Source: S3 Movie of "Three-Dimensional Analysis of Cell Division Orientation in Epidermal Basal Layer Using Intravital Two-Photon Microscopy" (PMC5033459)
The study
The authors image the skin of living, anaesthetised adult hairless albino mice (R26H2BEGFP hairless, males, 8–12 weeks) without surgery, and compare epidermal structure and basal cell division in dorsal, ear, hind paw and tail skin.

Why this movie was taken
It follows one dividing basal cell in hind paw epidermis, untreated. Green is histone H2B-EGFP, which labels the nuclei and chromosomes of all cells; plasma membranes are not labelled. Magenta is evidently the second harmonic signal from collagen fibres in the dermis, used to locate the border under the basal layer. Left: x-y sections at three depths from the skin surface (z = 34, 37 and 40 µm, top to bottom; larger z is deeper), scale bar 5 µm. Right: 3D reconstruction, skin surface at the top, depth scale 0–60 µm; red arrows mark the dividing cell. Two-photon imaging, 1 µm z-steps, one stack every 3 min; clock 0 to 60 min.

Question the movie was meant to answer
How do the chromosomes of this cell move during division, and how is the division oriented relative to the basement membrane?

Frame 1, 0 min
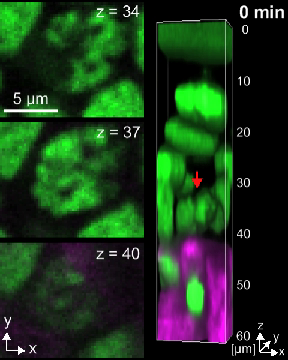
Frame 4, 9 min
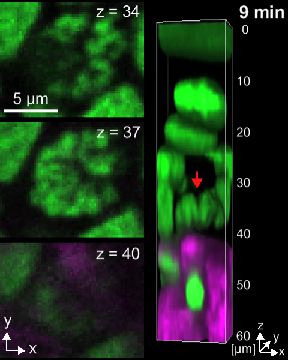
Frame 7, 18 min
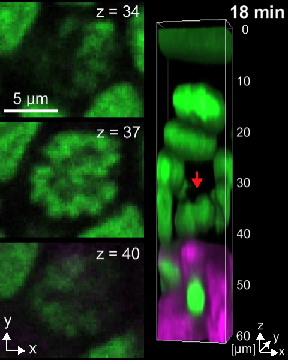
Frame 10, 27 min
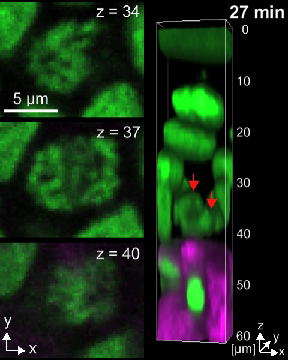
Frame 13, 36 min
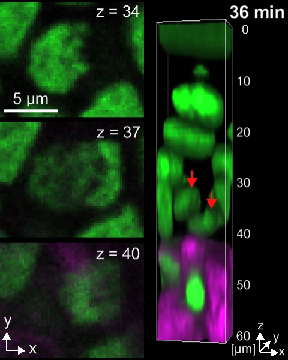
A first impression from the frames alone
The oblique division may be closer to parallel with a locally sloping dermal border. The frames show the collagen signal rising to a narrow peak near 41-42 µm under the marked cell, and at 40 µm it is patchy, on one side of the field only. In the reconstruction the outer daughter lies roughly over this peak and the inner one to its side. The notes' 45-50° tilt is measured against the optical horizontal. Inference: if the basement membrane slopes down from the peak toward the inner daughter, the true angle is smaller and both daughters could keep contact with it. This would also explain why the axis does not turn planar afterwards. The view is a projection and collagen is only a proxy, so the slope direction is uncertain.

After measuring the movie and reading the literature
Collagen bump probably does not flatten the oblique division
A small collagen bump does lie under this one dividing mouse paw skin cell, but it sits to the side, roughly midway between the two daughters, so it probably lowers the division's tilt only a little; the paper already measures such angles against the collagen border and already admits that the upper daughter might still touch it.

The decisive test cannot be run: the collagen surface in the division plane needs the full stack, and membrane contact needs a label that this mouse lacks. All that follows is for one cell.

In the hind paw, a basal cell divides so that one daughter ends nearer the skin surface. The first reader suggested that the floor beneath it slopes, so that the division may be closer to parallel with that floor.

The bump is real. It stays near 40-41 µm in all 21 frames, and the z = 40 section shows one strong patch. The 3D view misleads about its place. In the x-y section the patch lies roughly midway between the daughters and about 3-4 µm to one side of their line. On that line, collagen signal at 40 µm is stronger under the upper daughter in only 1 of 21 frames, although green leak may raise the lower side.

The projected axis is about 44-53° from horizontal, depending on how the nuclei are outlined. Measured against the projected border, it stays above the paper's 20° limit in 9 of 9 frames at the three lower thresholds, for both outlines. At the highest threshold it falls below 20° in 8 of 9 frames with one outline and 2 of 9 with the other. That counts against me. I trust the lower thresholds more because in S4 they meet both nuclei of a parallel pair, while the highest drops between collagen patches. In this cell the upper nucleus is further from the border than the lower in 9 of 9 frames. A neighbour and the lower daughter end at 42.1 and 41.3 µm, the upper at 36.4 µm. The borders under the pairs in S2 and S4 show no such slope, but neither division is oblique.

I conclude that the division is probably oblique, with a partial reduction of its angle: 0.78. Where the membrane runs, whether the upper daughter touches it, and why the axis stays tilted are untested.

The paper removes much of the worry. Angles were measured against the SHG border in the division plane, with tilted lines where needed. It states that an upper daughter might still contact the membrane. It gives no angle for this cell and does not mention the bump, which Fig 5A shows. Its hind paw sections show a comparatively even border at low magnification.

Contact by upper daughters is known in embryonic epidermis, where it predicts planar correction (PMC6959978). What remains new is one offset bump in one cell.

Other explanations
1. First reader: the local slope makes the division nearly parallel (<20°). For: threshold 60, 8 of 9 frames with one region choice. Against: 2 of 9 with the other, 0 of 9 at thresholds up to 40, off-axis patch, unequal gaps. About 0.15.
2. Partial correction: still oblique but lower than 45-51°, about 35-46°. For: medians at thresholds 30-40. This is the likeliest form of the best explanation, not separate from it.
3. The upper daughter keeps a thin foot on the membrane although oblique. Membranes are unlabelled; the paper allows it and it occurs in embryonic epidermis. Untested here; about 0.3 (judgement), compatible with 1 or 2.
4. The bump is green bleed-through or drift. Against: it survives leak subtraction and stays put, SD 0.3-0.4 µm. About 0.03.

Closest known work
Nearest: PMC5033459 (source, opened): same cell; angle referred to the SHG border and the contact caveat both in print. Left as new: only the offset of the bump and the nuclear gaps in this one cell.
PMC6959978 (opened, passages): in embryonic mouse epidermis, apical daughters of oblique divisions may keep basement membrane contact, which predicts planar correction within an hour; loss predicts perpendicular. Differs: embryo explants with membrane label; here adult paw, nuclei only.
PMC6592681 (opened, passages): same 20°/70° classes, relative to the plane of the basal layer, and angle predicts daughter position. Differs: embryonic; no local slope correction in the passages read.
PMC4783901 (abstract only, not opened): oblique 45-70° mitoses in human skin equivalents.

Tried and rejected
First depth calibration included an axis icon; redone from six labels, 5.09 px/µm. First segmentation merged daughters with neighbours; the replacement clipped the upper nucleus, so two region choices were compared. Upper-daughter x-y centroids were contaminated by a neighbour and remeasured; some y error may remain. The controls used a linear leak subtraction, the main movie a lookup table. In S4 the high-threshold border differs by up to 6 px between the daughters, so it is noisier. Searches on curvature, ridges, slope and adult paw gave no closer paper.

